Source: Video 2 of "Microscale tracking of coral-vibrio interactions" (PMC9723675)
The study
The authors keep small (3–5 mm) living fragments of the coral Pocillopora damicornis in microfluidic chambers with controlled flow, light and temperature, add the bacterial coral pathogen Vibrio coralliilyticus, and film coral and bacteria under a fluorescence microscope.

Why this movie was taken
It shows one fragment challenged with the pathogen; other movies show an unchallenged control and other challenged fragments. Before the experiment, fragments were kept at 31 °C for 3 days. Bacteria (strain YB2 carrying a DsRed plasmid, about 10^8 cells/ml) flow in for 2 h, then the inflow is switched back to filtered seawater. Green is the coral's own GFP, red is chlorophyll of the algal symbionts (green over red looks yellow), cyan is DsRed-labelled V. coralliilyticus. Single panel, 4x objective, scale bar 200 µm. The printed clock gives three closely spaced times per frame, probably one per channel, and runs from about 1 min to 7 h 21 min; where inoculation starts on this clock is not stated. Methods give 15 min between images, but the file seems more finely sampled.

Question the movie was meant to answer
Where are the bacteria over time, and does the coral's behaviour, tissue or fluorescence change?

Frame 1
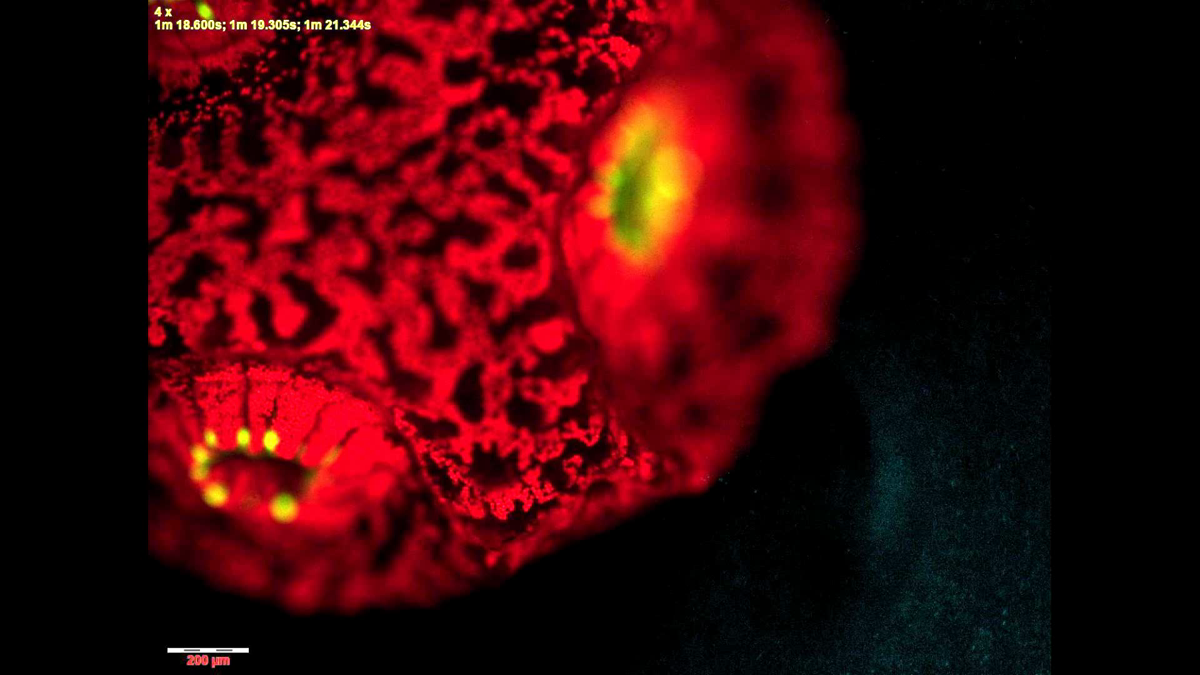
This is a living Pocillopora damicornis fragment, in which individual polyps are joined by a shared sheet of tissue, the coenosarc, over a skeleton. Chlorophyll marks the algal symbionts, which live inside gastrodermal cells and feed the host; gaps in their network are places with few algae, probably following skeletal relief, so they need not be lesions. Polyps capture food through tentacles and a mouth, and in corals generally, surface cilia and mucus move water and particles across the epithelium. The experiment asks whether V. coralliilyticus can get past these defences in a heat-conditioned host; in other work, warmth or a high bacterial load turns this association pathogenic (PMC6462045).

At this point the coral looks intact: symbiont-filled tissue is continuous to the fragment's edge, with no exposed skeleton. The lower polyp seems largely retracted, its GFP concentrated in spots around a dark oval opening, probably the bases of folded tentacles, with radial partitions behind them. The polyp on the fragment's side carries a broader GFP patch, blurred because it lies out of focus. Faint, speckled DsRed-channel haze in the seawater suggests bacteria are already arriving, although background could contribute. It is weaker beside the tissue, and no bacterial accumulation is evident on the coral or at its mouths.

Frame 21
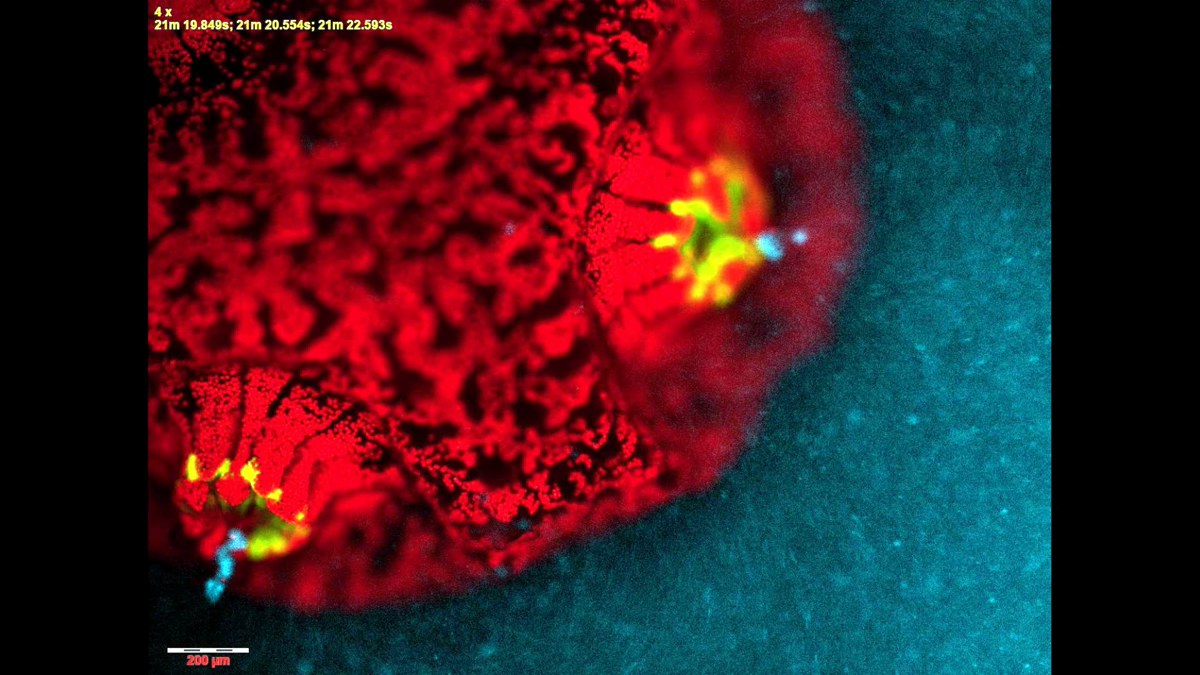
V. coralliilyticus now fills the seawater and is becoming concentrated at the coral's mouths, with the DsRed signal rising strongly by 11 min and again by 21 min. This supports the earlier haze being the first arrivals. In the lower polyp, a DsRed-bright clump sits inside the tentacle ring by 11 min; at 21 min a beaded strand, roughly 170 µm long, trails outward from it. Separate clumps lie just outside the side polyp's ring. Nothing this dense is on the coenosarc, so the bacteria are probably bound in mucus, gathered by cilia at the mouths. The order in the lower polyp favours expulsion of loaded mucus, but with 10 min between images, inward transport of a mucus rope remains possible.

Both polyps have moved: the lower has shifted and its ring changed shape, while the side polyp's GFP-rich tentacle bases now resolve separately, partly through a focus change. Symbiont-filled tissue remains continuous, with no visible lesion.

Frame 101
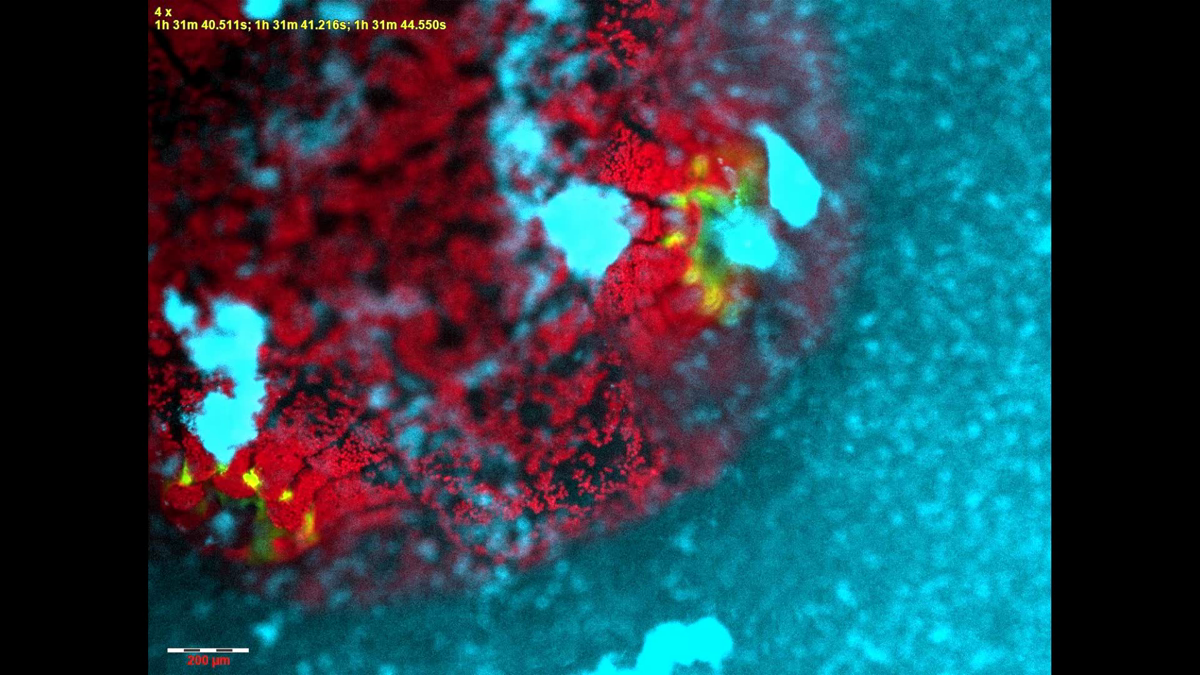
The coral is probably binding V. coralliilyticus in mucus and expelling it from its mouths in repeated cycles, as reported for other P. damicornis fragments challenged in daytime (PMC6462045). In the side polyp, a DsRed-bright clump fills the mouth by 41 min and is a strand draped over the tentacles by 61 min. By 71 min the mouth has cleared and a mass about 200 µm wide lies beside the polyp; a second plug then emerges, and by 91 min another mass lies outside the ring while the mouth holds more. This weakens the inward-transport alternative.

The lower polyp's strand thickens and lengthens until 61 min; afterwards a mass lies on the opposite side of its ring and grows to roughly 400 µm. A free clump in the seawater may be shed mucus.

Bacteria now also patch the coenosarc, especially along the groove by the side polyp, suggesting incomplete clearance, though penetration is unproven. Both polyps persist without a clear lesion. The chlorophyll signal falls by about 40% across the coenosarc and GFP weakens too. The fall is gradual and starts before the channel timing changes between 51 and 61 min, so that change cannot be its only cause. Bacteria over the tissue, focus or the algae's fluorescence yield could contribute; symbiont loss is not shown.

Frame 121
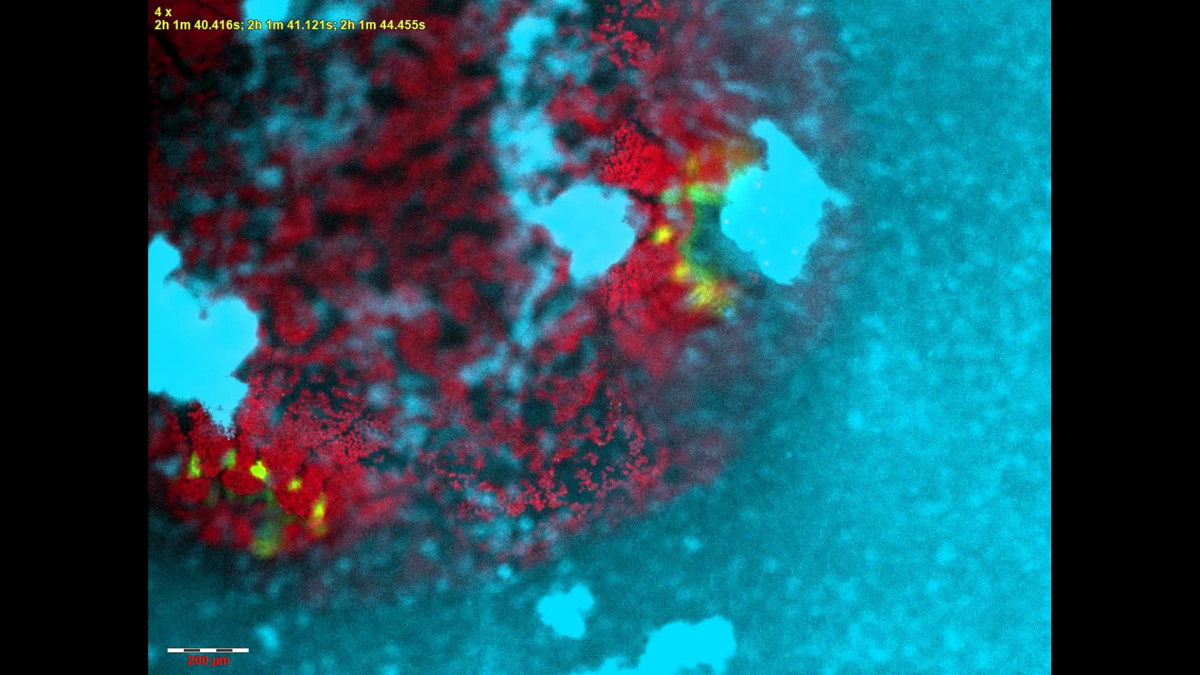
Both polyps keep releasing bacteria-laden mucus, and the loads now pile up beside them. In the side polyp, the mouth clump joins the outer mass by 101 min, a second bulge fills the mouth at 111 min, and by 121 min the mouth is clear while the outer mass has grown to roughly 300 by 400 µm. Steps within 10 min, matched to the mouth emptying, fit mucus addition better than bacterial growth alone.

The lower polyp's mass pulls away from its tentacles by 111 min, then a ragged tongue extends back toward them, probably fresh material joining it.

Clearance remains incomplete: the side polyp's inner mass and the coenosarc patches barely move, so something, probably mucus, is holding them against the flow. A new clump beside the fragment's edge also stays put, perhaps shed mucus caught on the chamber. V. coralliilyticus still fills the seawater, so washout is not evident. GFP at the tentacle bases persists, and symbiont-filled tissue has no clear lesion, but its chlorophyll signal has kept falling, to about 40% of the starting level.

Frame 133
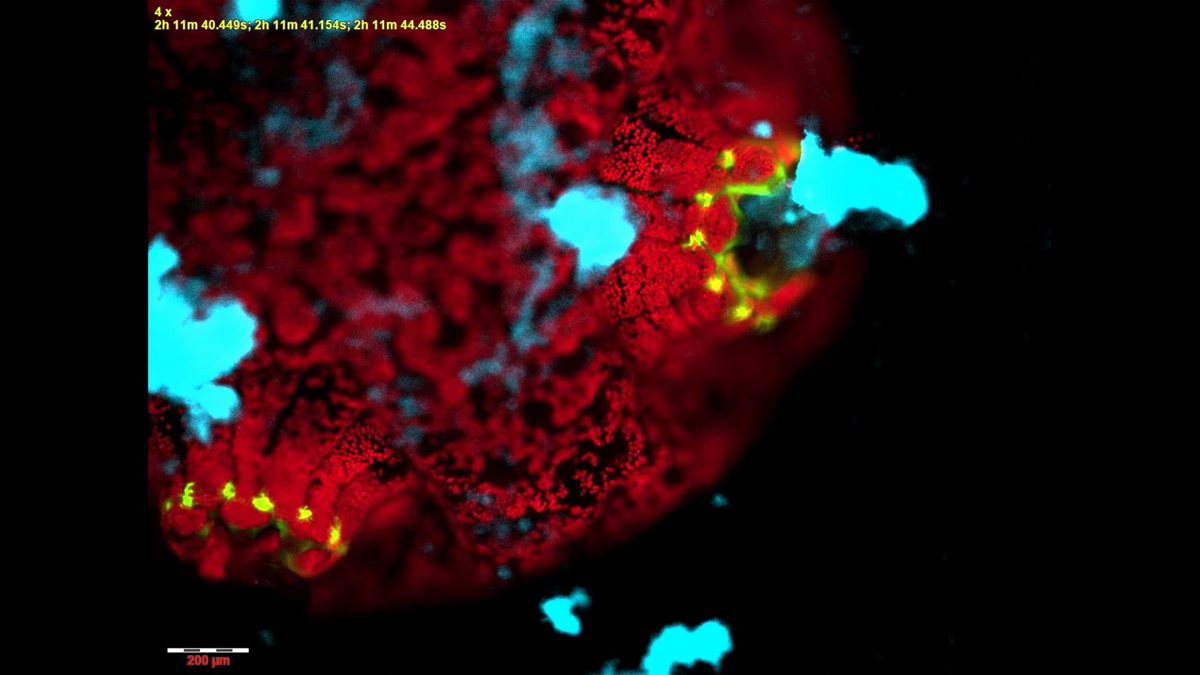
The seawater has been flushed of free V. coralliilyticus, leaving mainly the bacteria held by mucus or tissue. The DsRed haze collapses within one 10 min interval while dense clumps stay bright, which fits the switch to filtered seawater after 2 h of inoculation rather than loss of label. The bacteria remaining along the coenosarc groove are therefore held in place, though this image cannot say whether by surface mucus or by the tissue itself.

The side polyp's outer load has moved roughly 150–200 µm outward and now projects past the fragment's edge, probably drawn by flow as the coral releases it. Its uncovered ring looks wider, with faint DsRed signal still at the mouth. The inner mass hardly moves, and the lower polyp's load also stays, its ragged tongue now a rounded lobe.

Symbiont-filled tissue is continuous and the GFP-rich tentacle bases are distinct again, so bacteria in the water had veiled them and exaggerated the coenosarc patches. The veil explains little of the weak chlorophyll, however: with the water clear, that signal rises only about 13% and stays below half its starting level. A remaining mucus film, focus or a lower fluorescence yield of the algae could account for the rest.

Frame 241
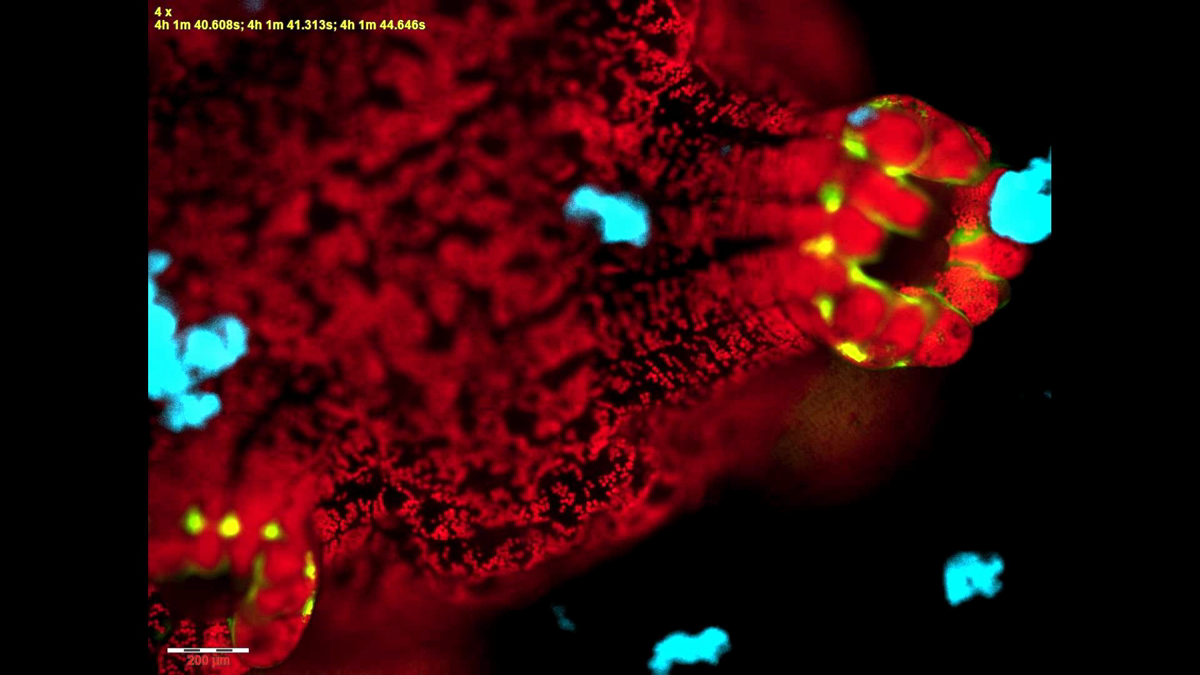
The coral has cleared most visible V. coralliilyticus from its tissue, and its polyps are now expanding. The coenosarc patches fade within 10 min and vanish by 2h31, so they were mostly held loosely, probably in surface mucus. In the side polyp, a veil of DsRed-labelled material, probably mucus, trails from the opening to the outer load at 2h41. At 2h51 the load covers the mouth and has a larger visible area, perhaps one more expulsion or a change of shape; by 3h01 it is free, and the few flecks left inside dwindle until almost none remain. A separate clump has lodged in the seawater beyond the fragment by 2h51. The inner mass and the lower polyp's load shrink but persist.

From 3h01 the side polyp inflates and extends roughly 300 µm outward, probably by relaxing its retractor muscles and filling its gastric cavity with seawater. Its tentacles plump up and reach the stalled load, while its column stretches, spreading the symbionts, so the darker gaps need not mean bleaching. The lower polyp also opens. Recovery from irritation fits, though spontaneous expansion is possible. The coenosarc's chlorophyll signal regains about a third but stays near 60% of its starting level. No lesion is visible.

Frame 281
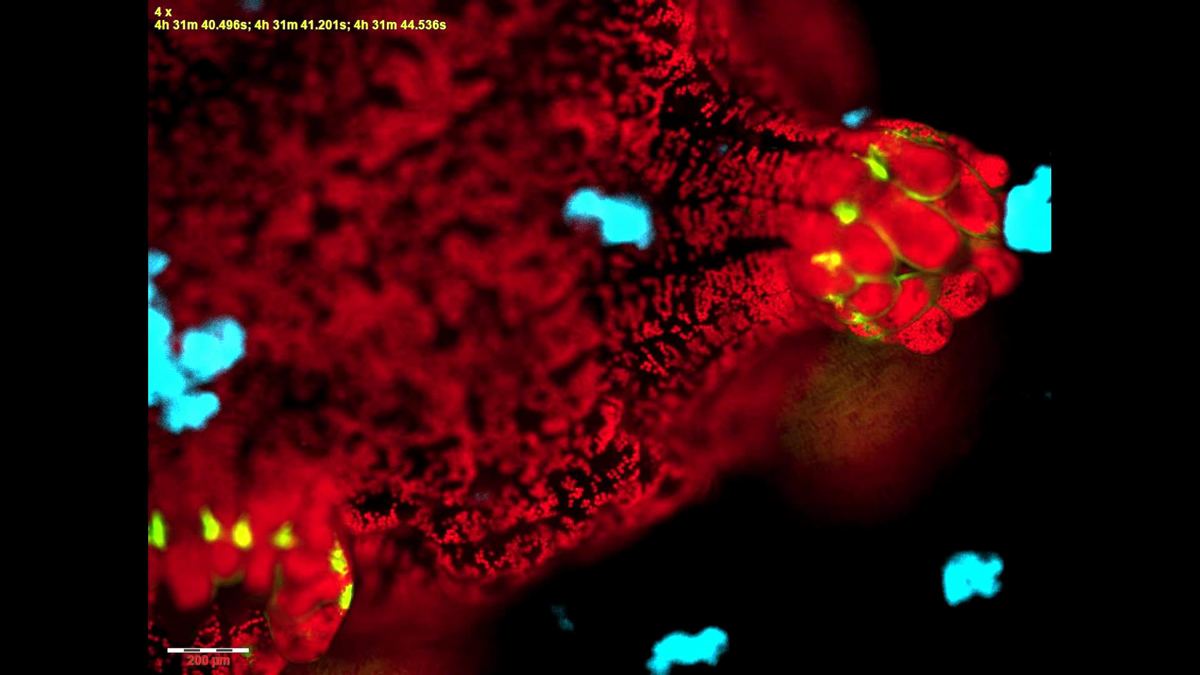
Both polyps are now actively bending and stretching, which requires working muscle and nerve, so the coral shows no sign of paralysis after its exposure. By 4h11 the side polyp shortens and swings away from its expelled load; by 4h21 it reaches out again past it, and by 4h31 it has drawn back partway with its tentacles folded over the mouth. The lower polyp also extends, by roughly 160 µm at 4h21, then partly returns. Such swings probably combine column-muscle contraction with shifts of gastric fluid; whether they are a defence or ordinary sampling of the water is unclear.

The inner V. coralliilyticus mass and a small fleck by the tentacles stay put while the polyp moves, so they probably rest in mucus or on the chamber rather than in the tissue. The outer load shifts only about 35 µm, perhaps nudged by tentacles. No new bacterial accumulation or lesion appears.

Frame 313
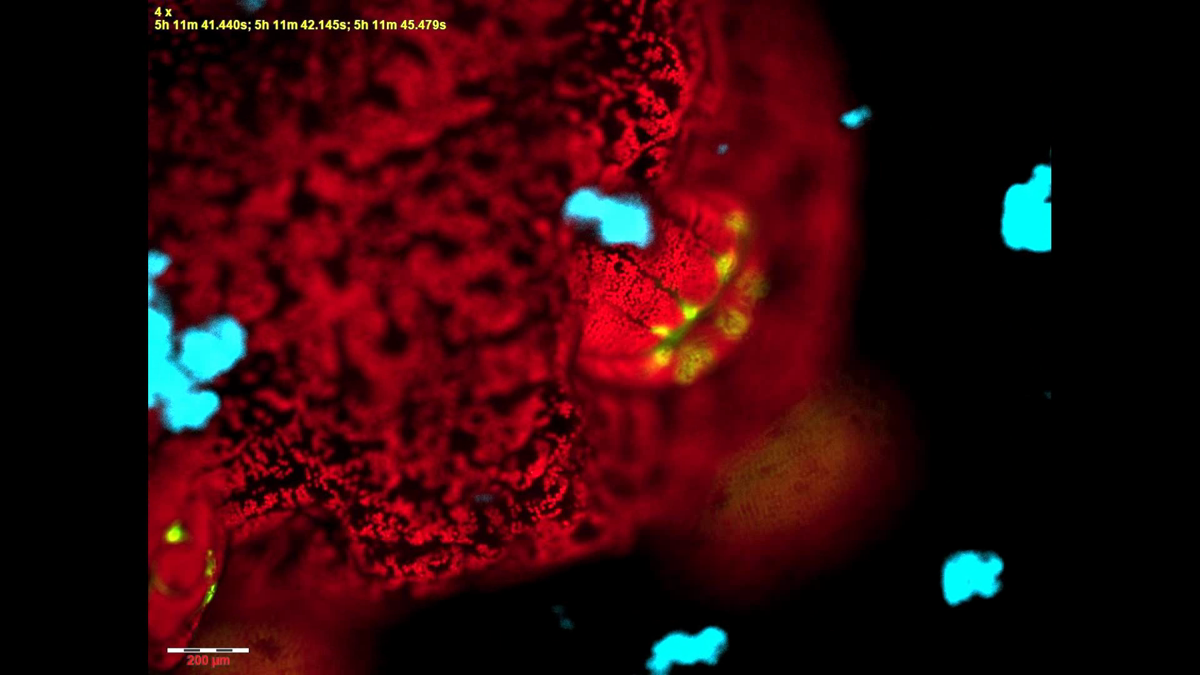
The side polyp completes another extension, then withdraws sharply, so its muscles and nerve net still work about three hours after the seawater cleared. By 4h41 its head swings roughly 400 µm toward the lower polyp; it swings partway back by 5h01, tentacles still plump. By 5h11 it has drawn in more than 500 µm, probably as retractor muscles shortened and gastric fluid left through the mouth. Its GFP spots now crowd into a tight arc, and symbionts are densely packed in the wall. The column's dark gaps have closed, supporting stretching rather than bleaching. The lower polyp leaves view by 4h41 and partly reappears by 5h01; a blurred, GFP-bearing neighbour, probably a third polyp, also shifts.

The dense V. coralliilyticus masses barely change. The inner one stays fixed even as the polyp collapses beneath it, so the chamber wall is its likeliest anchor. No fresh bacterial contact precedes the withdrawal, which could be spontaneous or triggered by something unseen; no lesion is visible.

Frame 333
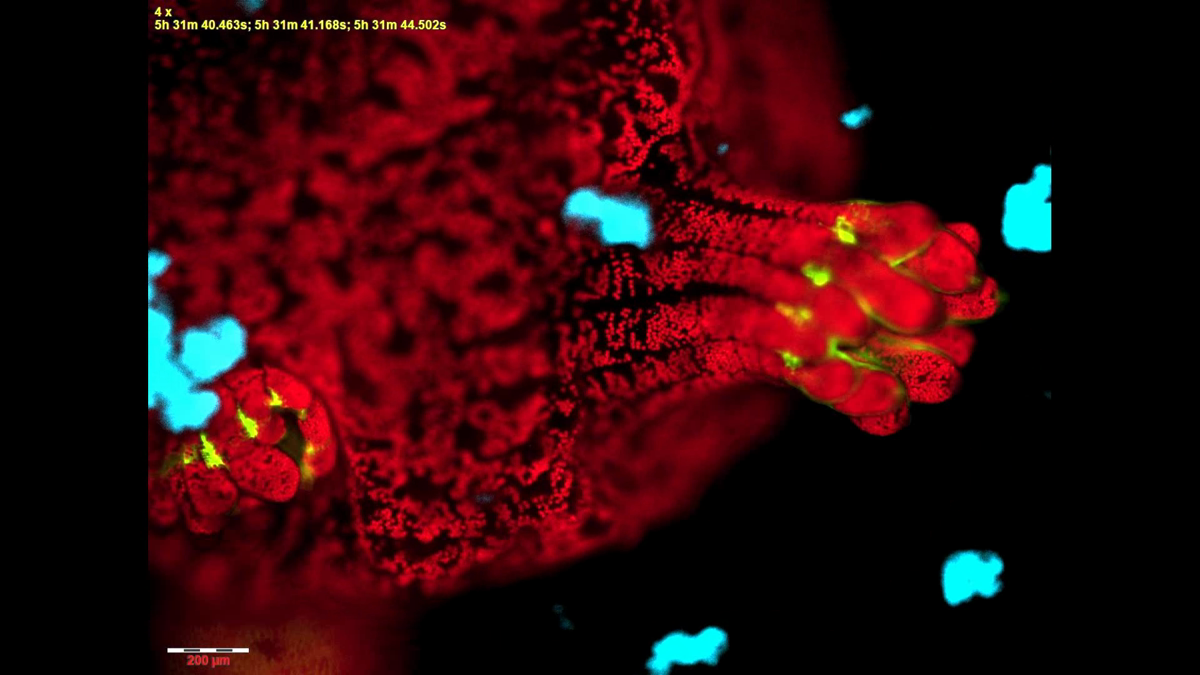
The side polyp reverses its withdrawal quickly, so the collapse was a transient contraction rather than the start of lasting injury. By 5h21 its tentacle bases have moved back out by roughly 400 µm, and at 5h31 it is still extended, tilted slightly toward the lower polyp, with plump tentacles. Such re-extension probably combines relaxed longitudinal muscles with seawater drawn into the gastric cavity. The dark lengthwise bands reopen between rows of symbionts, further supporting stretching over bleaching; they probably mark where the internal mesenteries attach.

The polyps act out of step. The lower one leans out over the fragment's edge until 5h21, then by 5h31 shortens against its base: its tentacle bases draw in by roughly 240 µm, the gaps around its base close, and its crown turns to show the mouth beside its old V. coralliilyticus load. The blurred third polyp leaves view as well, probably by retracting. Shortening of these two while the side polyp stays out fits local control better than a colony-wide alarm contraction.

The bacterial masses do not move, even where the lower polyp meets one, and no DsRed spread onto the tentacles, tissue loss or lesion is visible.

